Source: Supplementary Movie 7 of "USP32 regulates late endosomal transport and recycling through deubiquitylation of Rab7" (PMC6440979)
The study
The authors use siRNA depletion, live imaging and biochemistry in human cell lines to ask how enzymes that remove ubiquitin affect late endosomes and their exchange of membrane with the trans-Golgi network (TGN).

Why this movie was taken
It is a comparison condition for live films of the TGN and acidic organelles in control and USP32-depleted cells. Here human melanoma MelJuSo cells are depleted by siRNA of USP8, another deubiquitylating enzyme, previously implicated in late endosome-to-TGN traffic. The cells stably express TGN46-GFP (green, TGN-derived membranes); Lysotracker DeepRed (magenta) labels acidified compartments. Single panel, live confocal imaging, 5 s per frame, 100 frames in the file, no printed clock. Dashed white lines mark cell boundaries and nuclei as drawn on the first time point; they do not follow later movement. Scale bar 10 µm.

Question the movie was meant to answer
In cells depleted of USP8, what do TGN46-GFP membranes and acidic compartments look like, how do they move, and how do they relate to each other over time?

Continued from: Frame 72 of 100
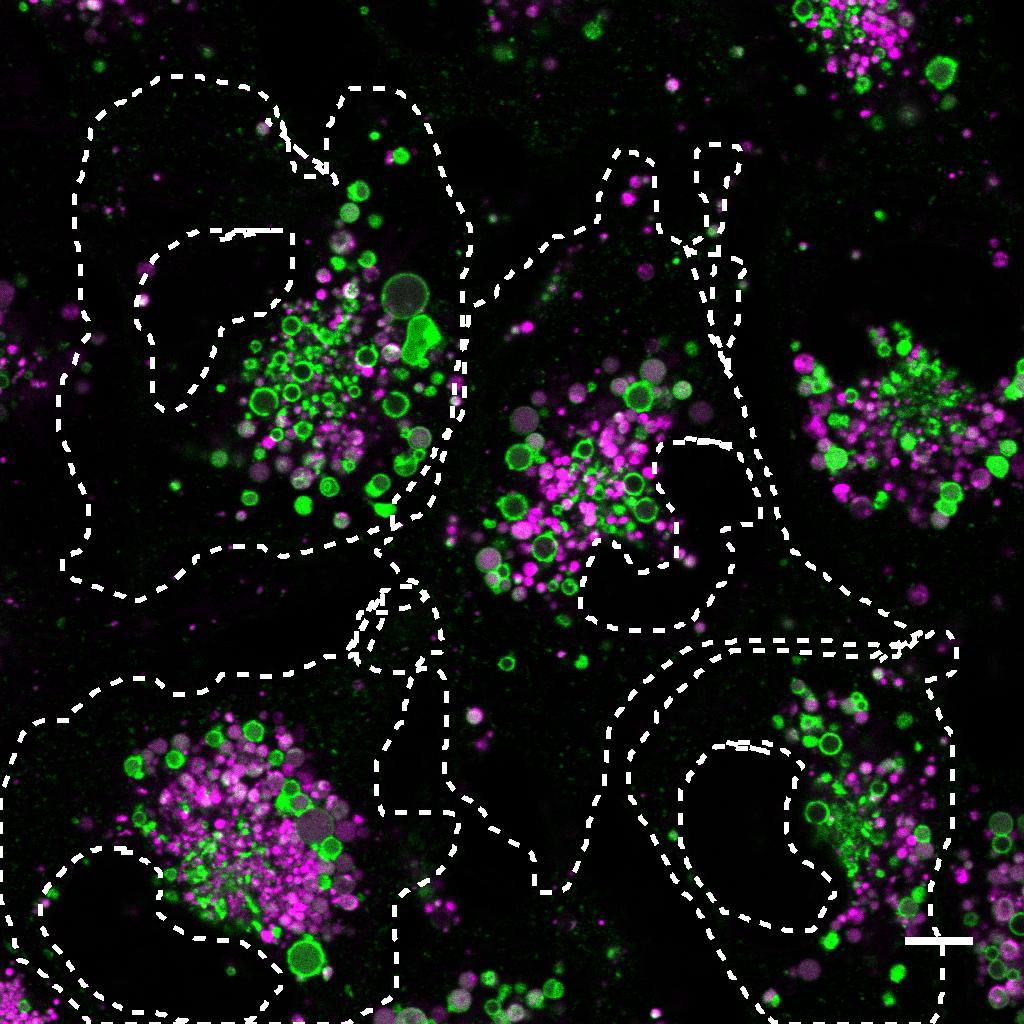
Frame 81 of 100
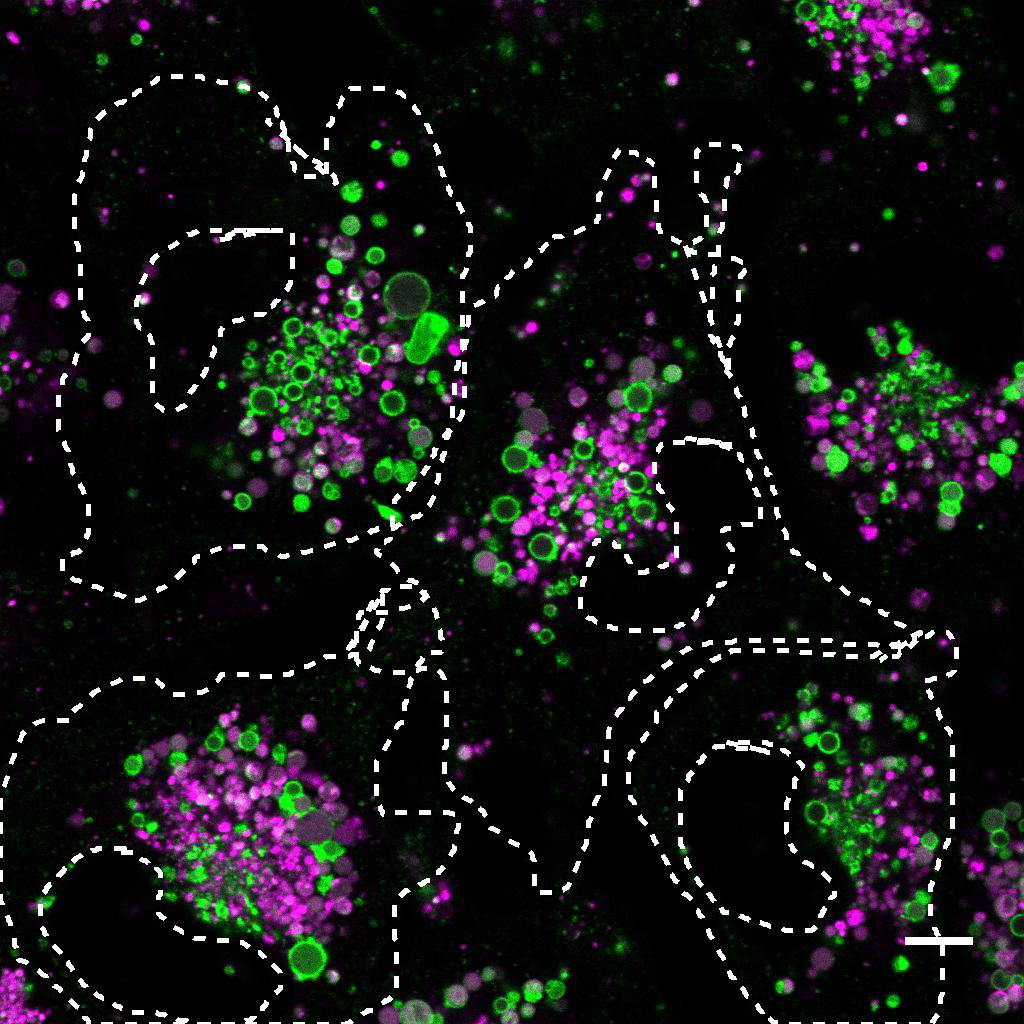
Contacts between TGN46 organelles in these USP8-depleted cells have two outcomes: some have ended in merger, while others, as now, come apart. In the upper-left cell, the former snowman pair parts further: over about the last 15 s the capped vacuole shifts roughly 2 µm inward and settles against another TGN46 organelle, while the other partner draws out into a tapered shape with a faint thread at its inner end. That thread suggests pulling by a motor or a residual membrane tether.

In the central cell, the bright organelle beyond the cluster appears to jump nearly 5 µm outward in one 5 s step, about 0.9 µm/s and consistent with kinesin, then springs back about 2 µm in the next step before leaving the focal plane, as if the motor let go or dynein took over. Small TGN46 rings later occupy the gap below the cluster, one beside an acidic vesicle without visible mixing.

The packed TGN46 body loses its side lobe, and the small ring at its end slides along its flank and is gone by 400 s; absorption, detachment or a change of focus would all fit. The two fused organelles remain single, and the largest vacuole keeps its size.

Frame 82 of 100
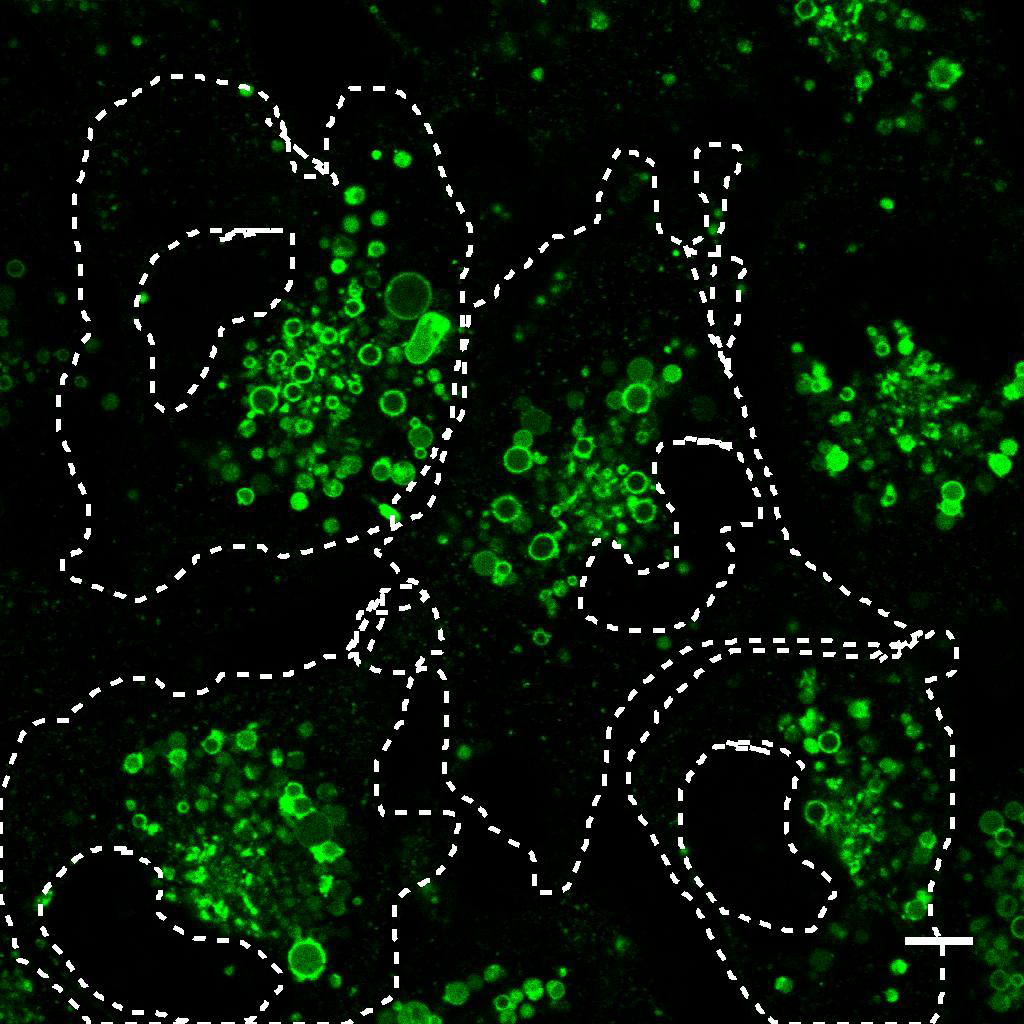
The Lysotracker signal disappears from every cell at once within this single 5 s step, while TGN46 organelles stay in place with their shapes intact. V-ATPase failure or proton leak would be unlikely to clear every acidic organelle so completely and synchronously, and the study's own close-up of this recording (Movie 8) keeps Lysotracker at full strength at this time point. The far-red channel is therefore simply missing from this frame, and the organelles have not de-acidified.

TGN46 alone still fills many formerly dual-labelled organelles as dim discs, including a large vacuole in the lower-left cell and the one beside a small ring in the central cell. Those organelles therefore probably do hold TGN46, perhaps on internal vesicles after ESCRT sorting, although out-of-focus membrane could look similar. The disc brightness does not follow the Lysotracker level of the frame before, which argues against spill-over of the acidic dye.

In the upper-left cell, the tapered former partner still trails a faint thread inward, which fits a drawn-out membrane tether. The small ring below the central cluster shifts less than 1 µm, and the earlier fusion product and largest vacuole are unchanged.

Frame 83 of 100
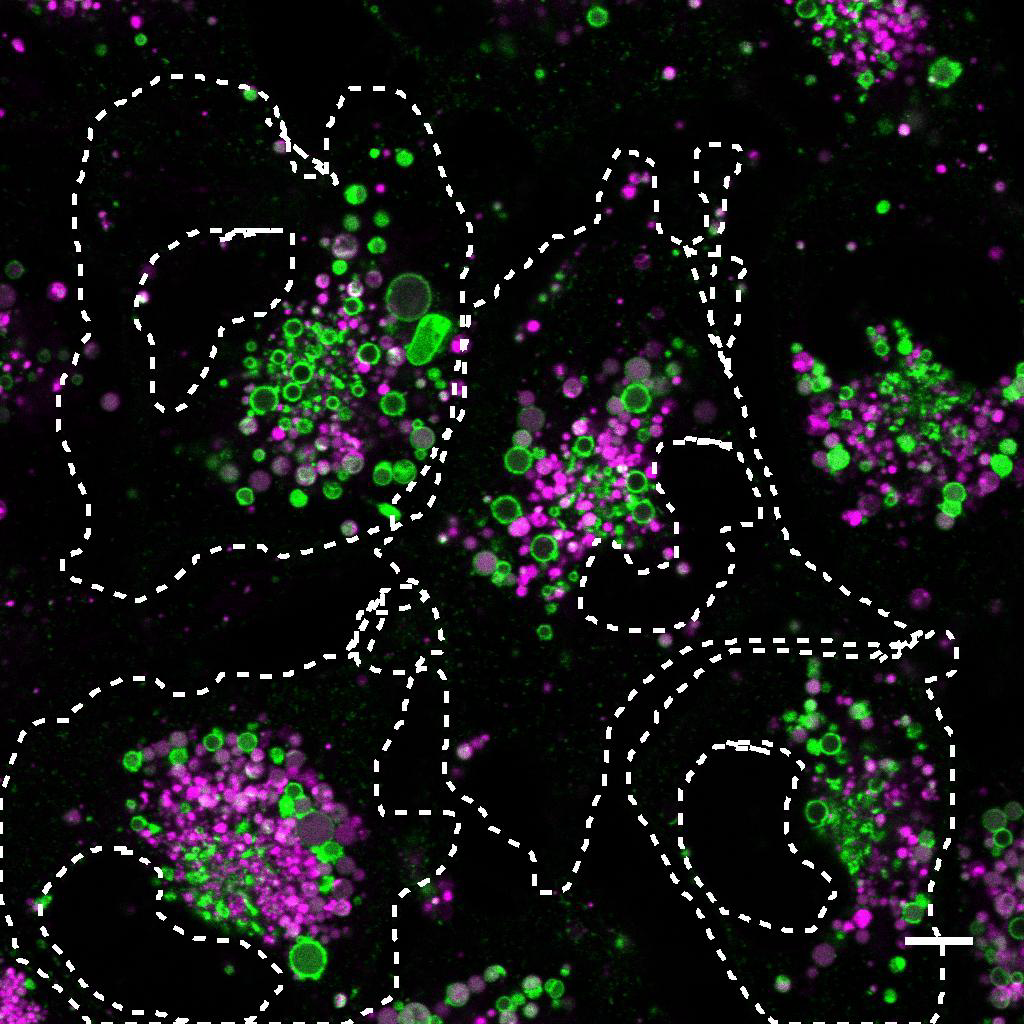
The acidic compartments return in every cell within one 5 s step, in the territory they occupied before and with no visible gradual refilling. Re-acidification of hundreds of organelles in step is implausible, so this confirms that the previous frame lost the far-red channel; V-ATPase and the proton gradient were probably undisturbed.

The returning Lysotracker falls on many organelles that showed TGN46 alone as dim discs, including the large vacuole in the lower-left cell and the one beside a small ring in the central cell. These are therefore acidic endolysosomes that probably contain TGN46, whereas several bright TGN46 rings and the packed body still lack clear Lysotracker. The largest vacuole has a faint mixed lumen, so it is probably weakly acidic rather than neutral. In the central cell's lower periphery, a dual-labelled organelle has an acidic tail without obvious TGN46, either a tubule or aligned vesicles. Organelles otherwise shift only about 1 µm or less, with no visible fusion.

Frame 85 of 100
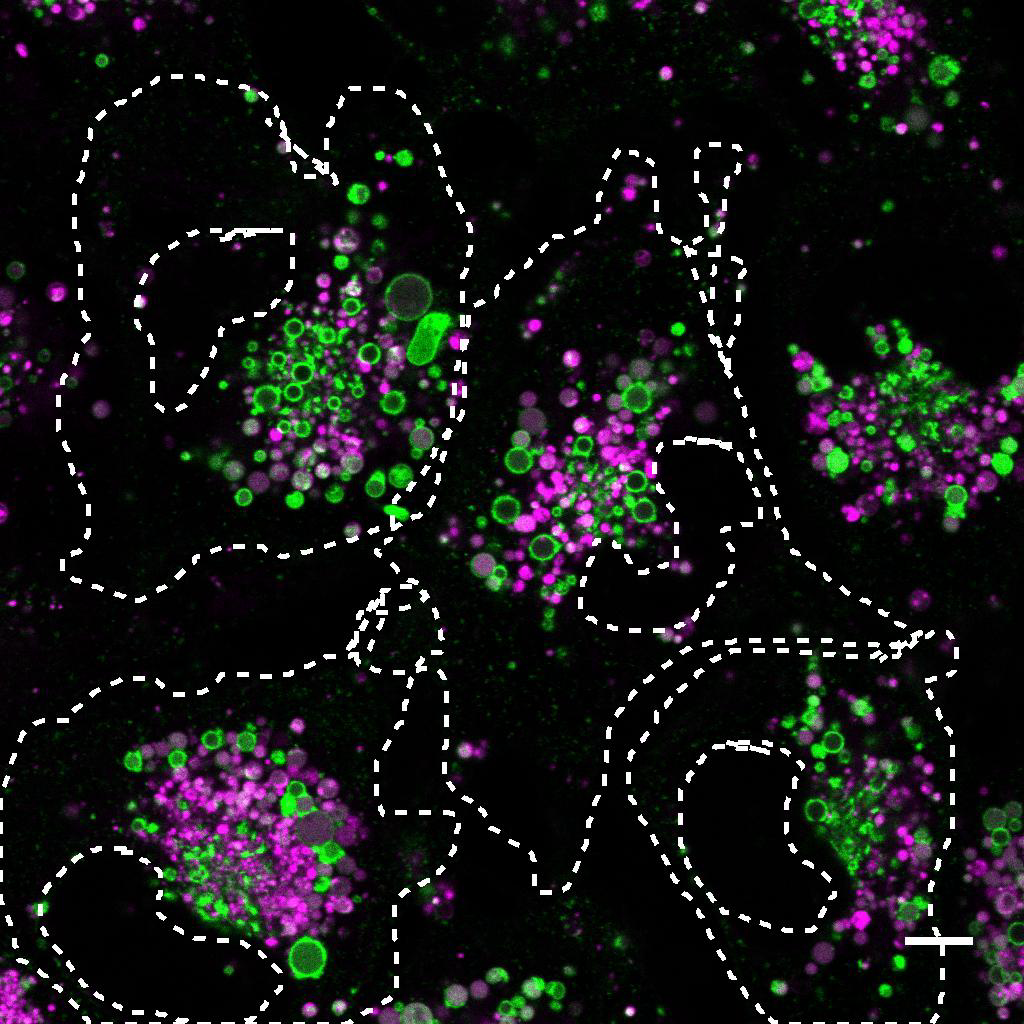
Small organelles keep rearranging around a stable core of large vacuoles, and the mixed structure in the central cell's lower periphery clarifies a little. Its acidic tail becomes more compact and resolves into a separate spot beside the dual-labelled organelle. Separate acidic spots already lay beside this organelle more than a minute earlier, so shifting vesicles in a row are likelier than a tubule that retracts or breaks, and fission is not established.

The small TGN46 ring below the central cluster appears to move inward about 1.4 µm and dims to a disc, so part of it has probably left focus. This would suit intermittent dynein pulling. A bright acidic organelle appears at the cluster's upper edge within 5 s, beside one that stays put, probably by entering the focal plane rather than newly acidifying.

In the upper-left cell, the tapered TGN46 organelle becomes a blunter rod without a clear thread, which suggests its tension eased. The packed body gains a brighter end and slight waist, but neither it nor the largest vacuole fuses or divides.

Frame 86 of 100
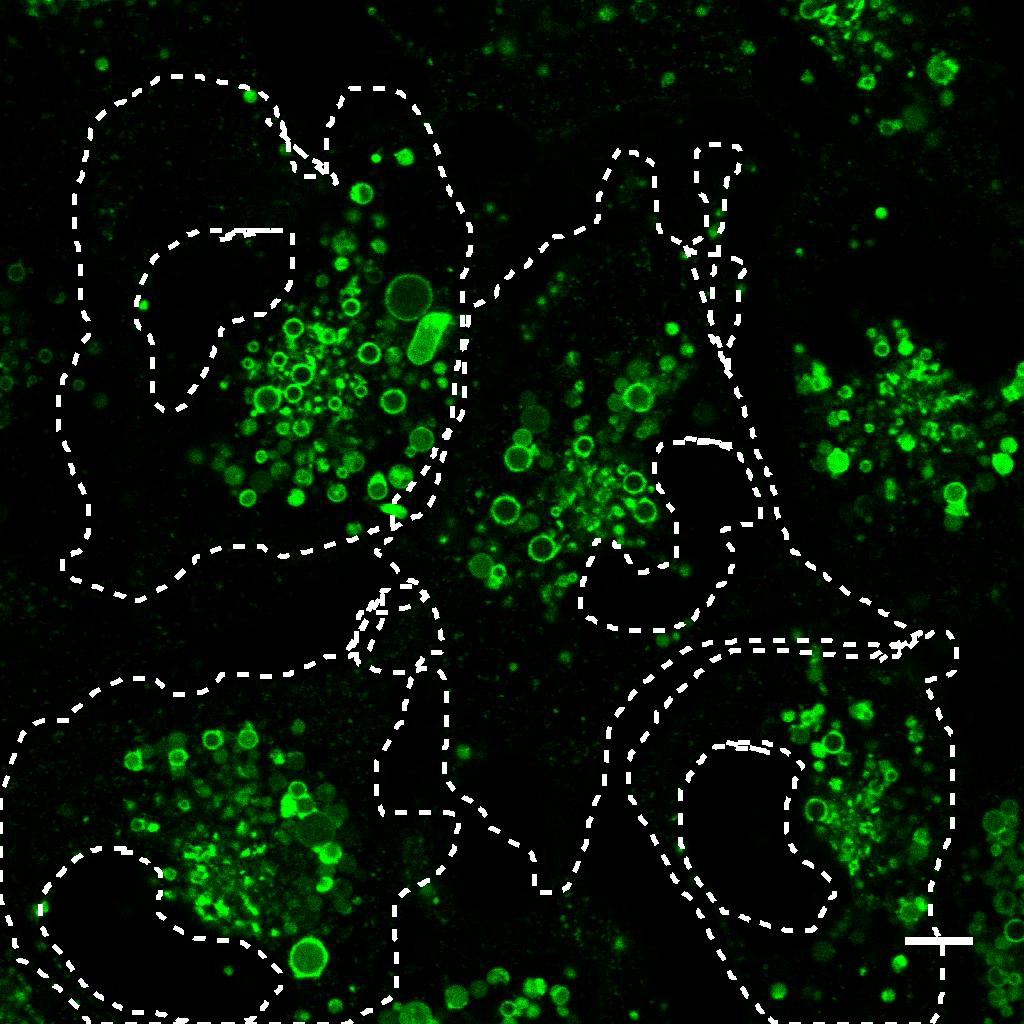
The endolysosomes have probably not lost their acidity: Lysotracker again vanishes from every cell within one 5 s step while TGN46 membranes hold their places, repeating the earlier far-red dropout that reversed at once. Acidity cannot be judged here.

TGN46 alone still reveals dim discs at the sites of many acidic organelles, including the large vacuole in the lower-left cell. This repeat supports TGN46 really being present in those endolysosomes, although it cannot separate luminal protein from out-of-focus membrane. In the central cell's lower periphery, the dual-labelled organelle remains as a TGN46 disc, but the acidic spot beside it leaves no clear TGN46 counterpart. The two therefore differ in composition, whether they are separate organelles or distinct domains.

In the upper-left cell, the blunt TGN46 rod looks slightly more pointed again, which could mean renewed pulling or a change in tilt. The packed body and largest vacuole stay side by side, and most rings shift less than 1 µm, with no visible fusion.

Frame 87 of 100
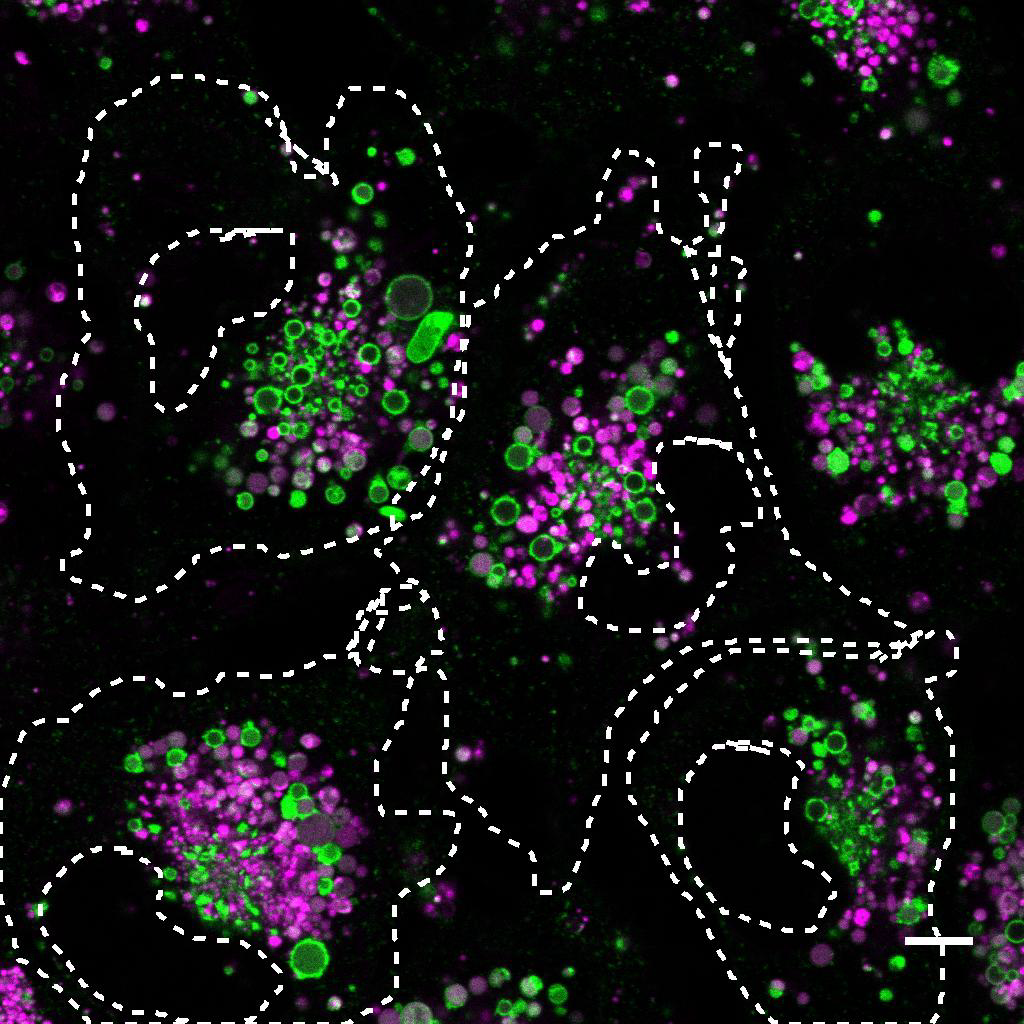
The acidic endolysosomes are still acidic: Lysotracker is back in every cell after one 5 s step, in the same clusters, which confirms a second far-red dropout rather than a collapse and rebuilding of proton gradients.

With both signals available, neighbouring organelles again show distinct compositions. In the lower-left cell, the large dim TGN46 vacuole holds moderate Lysotracker, vesicles packed beside it are acidic with little TGN46, and the bright TGN46 vacuole near the nuclear tip has no clear Lysotracker. These differences persist despite crowding, so any mixing is probably selective or slow. In the central cell's lower periphery, the acidic spot returns beside the dual-labelled organelle, so its absence in the previous frame came from the lost channel.

In the upper-left cell, the TGN46 rod is now a smooth, blunt ellipse, so its brief point was probably tilt rather than renewed pulling. The packed body and largest vacuole remain separate, most rings shift less than 1 µm, and no fusion or fission is visible.

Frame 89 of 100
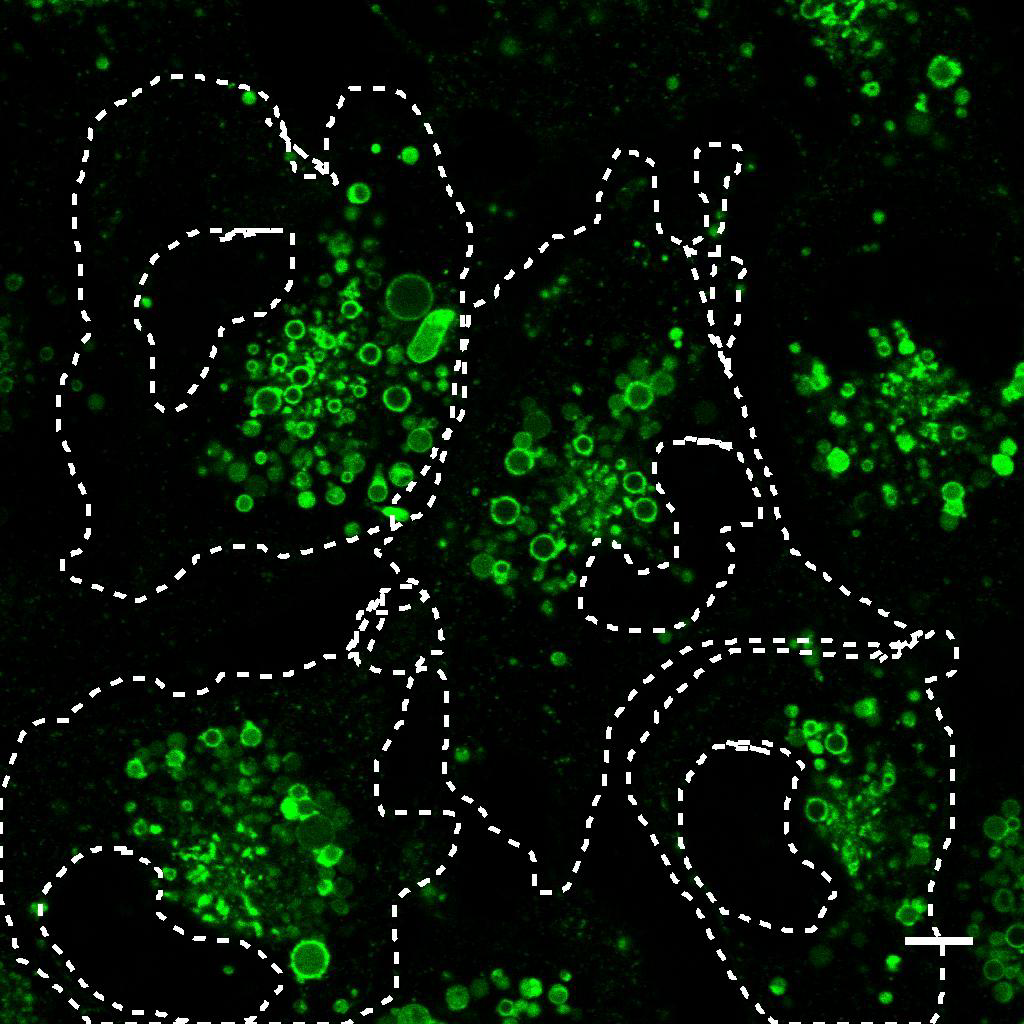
Membrane in the upper-left cell is being drawn out rather than fused. The TGN46 vacuole that was once half of the snowman-like pair still carries the bright membrane cap it has had for most of the movie, and this cap now stretches into a point about 2 µm long directed into the cluster, while the vacuole itself stays round. Its former partner, the rod, regains a fine tip on the side facing it. Both points lie inward, so dynein pulling or a residual tether could be deforming them; the pull acts on the cap rather than on the whole vacuole. This weakens my earlier view that the rod's tip was only tilt, though focal changes remain possible.

In the lower-left cell, a dual-labelled organelle at the cluster's outer rim appears to step outward by nearly 2 µm in the first 5 s, about 0.4 µm/s, compatible with kinesin.

Lysotracker then drops out of all cells for a third time while TGN46 membranes persist. The two earlier dropouts reversed within 5 s, and the study's close-up film of this recording again keeps the signal, so acidity is not lost. The large vacuoles, packed body and earlier fusion products are essentially unchanged.

